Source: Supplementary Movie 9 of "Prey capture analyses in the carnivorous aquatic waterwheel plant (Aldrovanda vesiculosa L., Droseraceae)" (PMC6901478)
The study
The authors put water fleas (Daphnia longicephala) into small water-filled cuvettes, each with one open trap cut from an Australian ecotype of the waterwheel plant, and film encounters with high-speed cameras. The snap-trap has two lobes joined by a midrib, infolded toothed rims and trigger hairs on the inner surface; foliar bristles stand beside it. The animal has a head with a compound eye, long second antennae used for swimming, and a tail spine.

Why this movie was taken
It is one of 14 recorded prey capture attempts (number 9), with a 6-day-old animal and about 5 animals per ml. Single greyscale view through a horizontal stereomicroscope, no stain or fluorescent marker, no genetic modification or treatment. Recorded at 1,000 frames per second, played at 20; no clock is printed, and many frames in the file are duplicates, so the real time per frame is uncertain. Scale bar 1 mm.

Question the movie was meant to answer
How do the animal and the trap each move during an encounter, which body part if any sets off the trap, and what becomes of the animal?

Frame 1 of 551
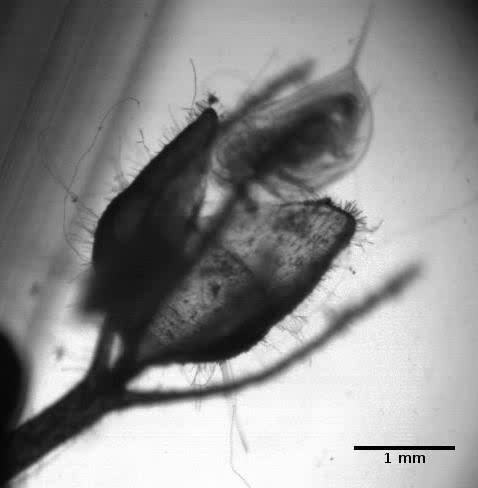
The waterwheel plant's trap is a modified leaf blade: two thin lobes hinged along a midrib, carried on a petiole and flanked by stiff bristles. Earlier work shows that deflecting the sensory hairs on the inner lobe surfaces triggers action potentials. Cells in the motor zone beside the midrib then lose turgor, the midrib bends, and this small bending, together with release of stored elastic stress, is amplified into lobe closure within roughly 20 to 100 ms. The infolded toothed rims help bar escape before the trap narrows more slowly and digests its catch. The experiment asks which part of the water flea touches a hair, and whether the animal escapes the snap.

The trap is still open and untriggered: its lobes stand well apart, and light passes through the thin wall of one of them while the other is seen nearly edge-on. The water flea is already at the entrance, apparently head first, since its tail spine points away from the trap. Its head end lies between the free rims, with appendages, probably including a swimming antenna, reaching toward the interior, but most of its carapace remains outside. The trigger hairs cannot be resolved, and a bristle crosses the opening, so contact cannot be judged yet.

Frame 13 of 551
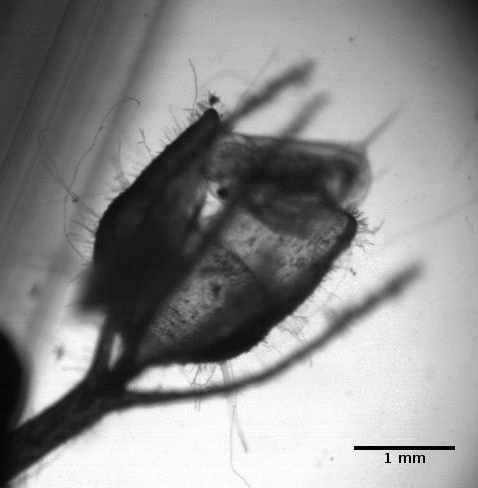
The water flea is moving into the mouth of a trap that is still armed. Its body pivots about its head, which stays near the rim of the darker lobe, while the tail-spine base swings inward by roughly 0.8 mm. This tips the animal nearly 30 degrees, so that it lies across the entrance with its back outward and its limb-bearing underside toward the chamber. The lower carapace now shades the thin lobe from behind, so part of the body is already inside, and a dark spot, probably the compound eye, has emerged beside the bristle. The entry is therefore turning from head-first to underside-first. The turn is steady and probably driven by the swimming antennae, though no stroke can be resolved.

The lobes have kept their spacing, so the motor zone has produced no visible bending. Either no trigger hair has been deflected enough or the response is still in its latent phase; hair contact remains unresolved.

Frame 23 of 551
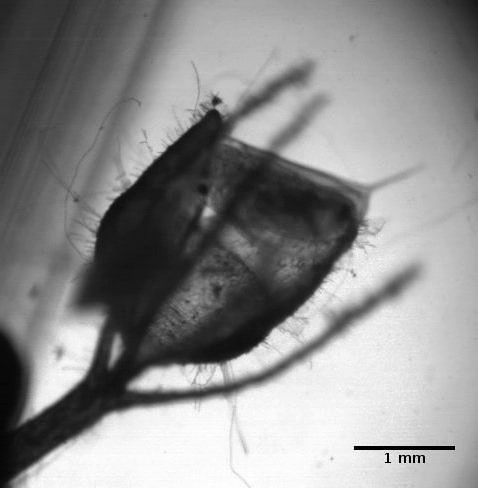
The water flea is rotating deeper into the trap, so its body now largely fills the entrance. Its rear end does most of the moving: the tail-spine base swings inward by almost half a millimetre and the back tilts another 15 degrees or so, until the carapace spans from one lobe rim to the other. The eye slides about 0.2 mm toward the darker lobe, so the head is no longer a fixed pivot but is pushing in as well. The underside sinks further into the chamber, bringing limbs and carapace margin nearer the area where trigger hairs stand, while the spine still points out.

The trap has not snapped. Both lobes shift by about 0.02 mm in the same direction, the darker one inward and the opposite one outward, so the gap between them does not change. Motor-zone bending would bring the lobes together, so the flea is more likely pushing the whole trap as it wedges itself in. No hair contact can be seen.

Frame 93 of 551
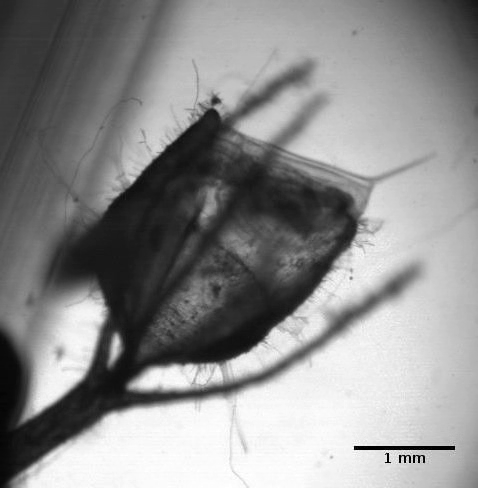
The water flea has stopped sinking into the trap and has rolled or backed slightly outward. Its tail-spine base moves out by about 0.1 mm, and more of the thin, clear carapace along its back rises beyond the rim of the translucent lobe. The eye slips behind the darker lobe early in the interval, where it stays faintly visible and moves only about 0.1 mm farther, so the head has come to rest just inside that lobe. A larger dark patch deeper on the same lobe is a separate, fixed feature and not the eye. A blurred body with a faint fringe, probably a second water flea in another plane, slides away from the trap base along the outside of the darker lobe and then nearly stops.

The trap remains open. Both lobes ease back by about 0.02 mm, undoing their earlier shared shift while the gap stays the same. They behaved like lobes pushed by the animal and then released, with no sign of motor-zone bending. With no snap after this much movement inside, the sensory hairs have probably not been deflected enough, though they cannot be made out behind the body.

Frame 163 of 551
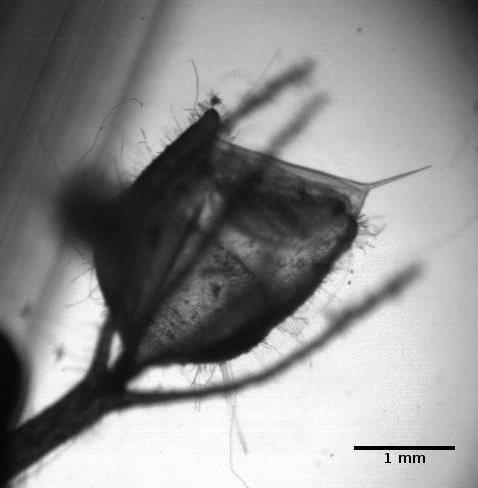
The water flea rocks inside the trap and makes a swimming stroke there. Early in the interval a feathery fan of setae, almost certainly a second antenna, sweeps out from behind the darker lobe, across the opening above the midrib and onto the inner face of the translucent lobe. The head then dips: the eye, seen faintly through the darker lobe, sinks about 0.2 mm into the chamber by two-thirds of the way through, then returns. The tail-spine end shifts less, so the animal is mainly pivoting about its rear, and its back finishes roughly 0.1 mm deeper than before. The antenna's path crosses the chamber where sensory hairs stand, although the hairs are not resolved and no contact can be shown.

The blurred body beside the darker lobe slides steadily toward the trap opening by about half a millimetre while the water flea dips and recoils. That independent motion supports a second, out-of-focus animal.

The gap between the lobes does not narrow, so the motor zone shows no sign of bending. A full antennal sweep inside has not visibly triggered closure: either the sensory hairs have been missed or brushed too weakly, or this trap responds poorly. The frames cannot tell these apart.

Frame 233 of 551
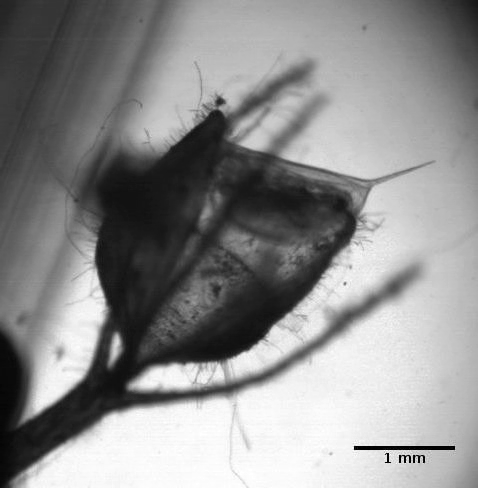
The trap begins to close, very slowly, just after the water flea sweeps an antenna through the chamber. Early in the interval the feathery antenna swings out from behind the darker lobe, over the midrib and across the inner face of the translucent lobe. About ten frames after the sweep begins to die away, both lobes start to move inward, each by about 0.04 mm, and the gap narrows by about 0.07 mm while the petiole stays still. Earlier shifts carried both lobes the same way; this paired approach fits the first motor-zone bending. The order makes the antenna a good candidate for deflecting a sensory hair, but no contact is visible, and pulling by the flea's limbs is not excluded.

Midway through, a slender, branched appendage with setae, probably an antenna on its recovery stroke, emerges past the darker lobe's tip and straightens between the bristles in free water. The stroke gains the flea little: the spine base rises only about 0.05 mm and the carapace still spans the entrance.

The blurred body behind the darker lobe keeps sliding toward the opening, by roughly another half millimetre. Its outline grows sharper and a rod-like projection, probably an antenna, appears beside it, so it is probably a second water flea.

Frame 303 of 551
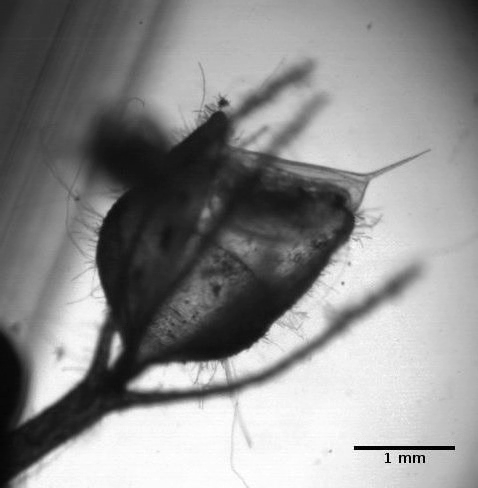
The water flea tips head-down in a trap that goes on closing slowly. In the middle of the interval the extended antenna swings back in from the water, and a feathery fan of setae, probably the same antenna or its partner, sweeps from behind the darker lobe across the midrib and the inner face of the translucent lobe. As it sweeps, the tail-spine base rises by more than 0.1 mm and the eye, faint behind the darker lobe, sinks by about 0.15 mm. The timing suggests that the stroke pitches the body instead of freeing it. The antenna partly reappears outside near the end. A larger dark patch deeper on the darker lobe comes back into view as the passing animal's shadow moves off; it belongs to the lobe and is not the eye.

Both lobe rims move inward by only about 0.02–0.03 mm, but they continue in the closing direction, and the gap loses another 0.05 mm. Slow motor-zone bending explains this better than jostling, although the flea's pull could contribute. The antenna again passes through the space where sensory hairs stand, with no contact resolved. The presumed second animal slides on outside the darker lobe by about 0.4 mm, apparently without disturbing the trap.

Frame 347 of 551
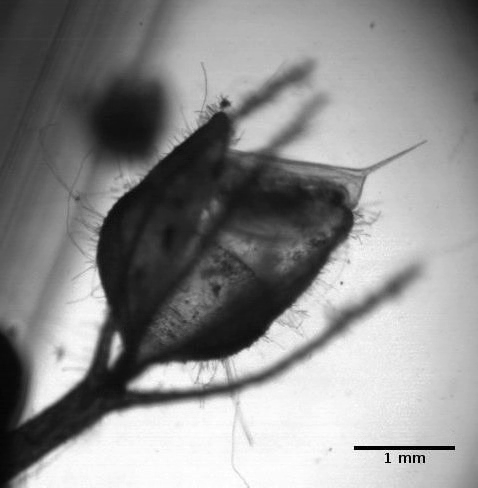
The water flea nearly pauses, head down in the trap. Its eye, still faint behind the darker lobe, sinks only about 0.05 mm, so the head keeps the depth it gained. About halfway through, the rear lifts slightly, with the tail-spine base rising about 0.05 mm, and the slender appendage beyond the darker lobe's rim then drops from view, probably an antenna drawn back in. No sweep across the inner lobe is visible this time.

The lobes keep creeping together while the animal is almost still: both rims move inward by about 0.02 mm and the gap loses about 0.03 mm. Slow movement during this pause is better explained by the plant's own motor-zone bending than by the flea pushing or pulling, though passive recoil of the loaded lobes is possible.

The presumed second animal pulls clear of the darker lobe and becomes a compact body with open water between it and the wall. The lobe does not follow it, so it was probably passing in another plane, not pressing on the wall.

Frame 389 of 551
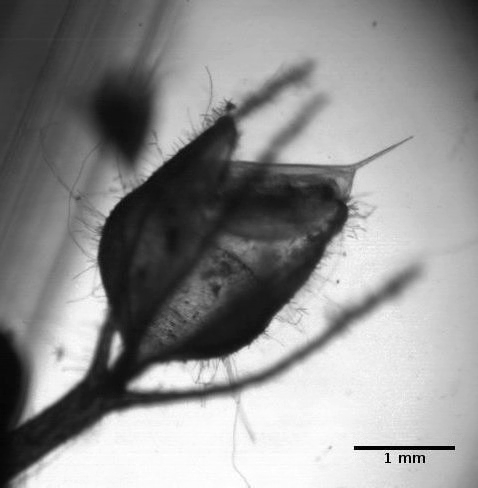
The trap's closure now speeds up. Both lobes continue inward, and the gap between their tips narrows by about 0.14 mm while the petiole stays still. For about the first half of the interval the rims only creep; then the gap shrinks roughly ten times faster. This acceleration fits midrib bending in which motor-zone turgor loss begins to release stored elastic stress.

Early on, a faint appendage, probably a swimming antenna, sinks onto the back of the carapace and disappears. Movement then shows beside the head, deep between the lobes, and the rims speed up at about the same time. A stroke like this could have swept another sensory hair and strengthened the response, but the acceleration could equally be the next stage of a closure already under way. No contact is visible, so the trigger remains unidentified.

The flea is carried along: its spine base shifts about 0.13 mm toward the darker lobe, as if pushed by the opposite rim, and its body tips several degrees head-down. Its back and spine still protrude, so capture is not assured.

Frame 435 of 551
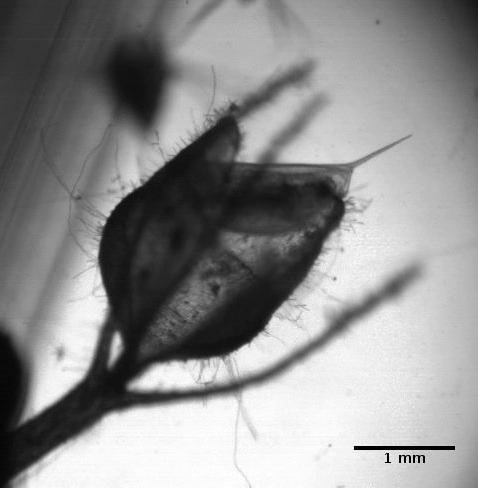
The trap's closure slows almost to a standstill with the entrance still wide. The lobe tips come together by only about another 0.06 mm, nearly all of it in the first quarter of the interval, leaving a gap of about 1.5 mm. The water flea's carapace spans that gap, so its body is probably wedging the rims apart and resisting the force from the bent midrib. A partial motor-zone response would also fit, and the two cannot be told apart here. In natural populations, large prey has been found clamped between the lobes of this plant (PMC7671111).

The flea is now held but not swallowed. Its lower carapace margin rises slightly as the opposite rim presses in, while its back and spine stay outside. Its eye can no longer be made out through the darker lobe. It makes no obvious escape stroke, though its appendages are hidden. It is pinned for now, and the toothed rims have not met to seal it in.

The presumed second flea moves about 0.3 mm away from the trap as a faint arm, probably an antenna, spreads from its side. The snap involves only the first animal.

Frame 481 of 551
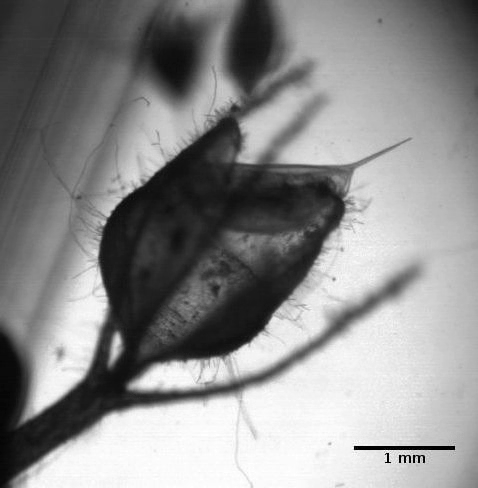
The trap and the water flea have reached a standoff: the gap between the lobe tips changes by only about 0.01 mm. The fast phase of closure is therefore over, with the lobes probably resting against the carapace, where its stiffness balances the force from the bent midrib. A closing movement that ended early by itself remains possible. The spine and back settle by only about 0.01–0.03 mm, so the flea makes no visible escape effort, though limb beating inside would be hidden. In other work, closure is followed by a slow narrowing of the trap around its prey (PMC7671111); no clear narrowing is visible here.

Outside, the presumed second flea drifts about 0.4 mm along the outside of the trap, and another blurred animal, apparently also a flea with an antenna spread, descends by roughly 0.8 mm toward the bristles. Neither disturbs the trap, and the blur suggests that they lie in other planes.

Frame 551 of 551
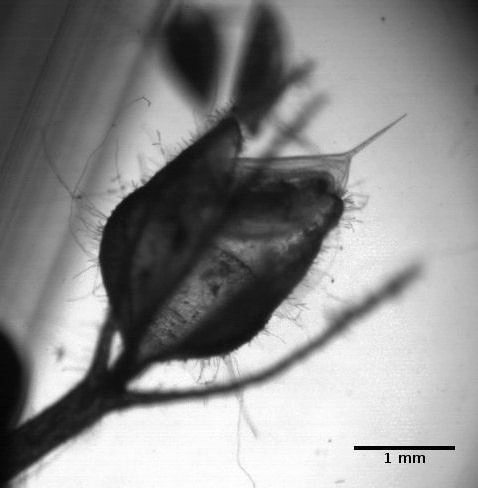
The trapped water flea makes a visible effort at the very end, and the trap still holds it. After staying almost still for most of the interval, its rear jerks outward: the tail-spine base rises about 0.1 mm, the spine swings up by roughly 10 degrees, and more clear carapace shows above the opposite rim. The lower carapace margin sinks slightly as the back rises, so the body is probably rocking or rolling rather than sliding out. Hidden antennae or limbs probably drive the jerk, which shows that the flea is alive and not rigidly clamped.

The lobe tips stay about 1.5 mm apart. They creep together by no more than about 0.03 mm, part of which may come from the jerk, so the trap shows no clear further closure and no reopening. Such struggling could restimulate sensory hairs, but no strong narrowing follows before the movie ends. The flea is held but not sealed in; whether it escapes, and which body part set off the closure, remain unresolved.

The descending flea moves roughly 0.4 mm closer and spreads an antenna across a bristle, without visibly disturbing the trap.

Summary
The waterwheel trap is a leaf-derived snare. In earlier work, bending a sensory hair fires action potentials; motor-zone cells then lose turgor, stored elastic energy is released, and the midrib bends and pulls the lobes together (PMC9330566). No clock is printed, so times here are frame numbers; the recording and playback rates suggest about 1 ms per frame. A water flea entered a fully open trap head-first (frame 1) and turned underside-first until its carapace spanned the entrance (frames 13–23). Inside, it swept a feathery swimming antenna over the midrib and the inner lobe surface three times (about frames 100–118, 174–192 and 262–280). The gap between the lobes stayed constant until about frame 195, just after the second sweep, when both lobes began to creep inward. The creep removed about 0.16 mm by frame 360, then a faster phase removed a further 0.18 mm by frame 400. Closure then stalled. In all, the gap fell from about 1.85 to 1.5 mm, roughly a fifth, while the petiole stayed still. The flea's carapace probably wedged the rims apart. The flea was still moving at frame 551.

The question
The movie answers partly. It shows the movements well: the flea pivots in, strokes and tips head-down (frames 1–303); the lobes approach slowly (195–360), then faster (365–400), then stop. It does not prove the trigger. The antenna is the best candidate, because a sweep through the chamber ended just before the lobes first moved and another stroke probably accompanied the acceleration; still, the hairs and any contact are not resolved, and the first sweep had no visible effect. The flea ends alive, held between the rims with its back and tail spine outside. The authors list this encounter as a successful capture, but the recording shows neither a sealed trap nor an escape.

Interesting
First, closure began only after repeated strokes inside. The first sweep may have missed the hairs, or stimuli may have had to add up; in the related Venus flytrap two touches are usually needed, though one can be enough (PMC7351144). I am confident of the delay but unsure of the cause. Deflecting single hairs with a microprobe while recording action potentials would test this.

Second, closure was slow and incomplete. In companion recordings of the same study (movies 1, 8 and 10), the rim holds within about 0.02 mm until an abrupt snap, about ten times faster than the fastest movement here. A large animal may load and block the lobes, which is moderately likely, as large prey is found clamped in natural traps (PMC7671111). A weak motor response in this cut trap could look the same. Comparing empty traps with traps holding rigid beads of graded width, and measuring closing force, would separate them.

Third, slow paired narrowing preceded the faster phase. I am confident that it happened, because both lobes moved together, even while the flea paused. That it reflects gradual turgor loss before elastic release is a guess; lobes pulled by the flea could contribute. Tracking lobes and midrib in traps triggered without prey would show whether the plant alone produces it.

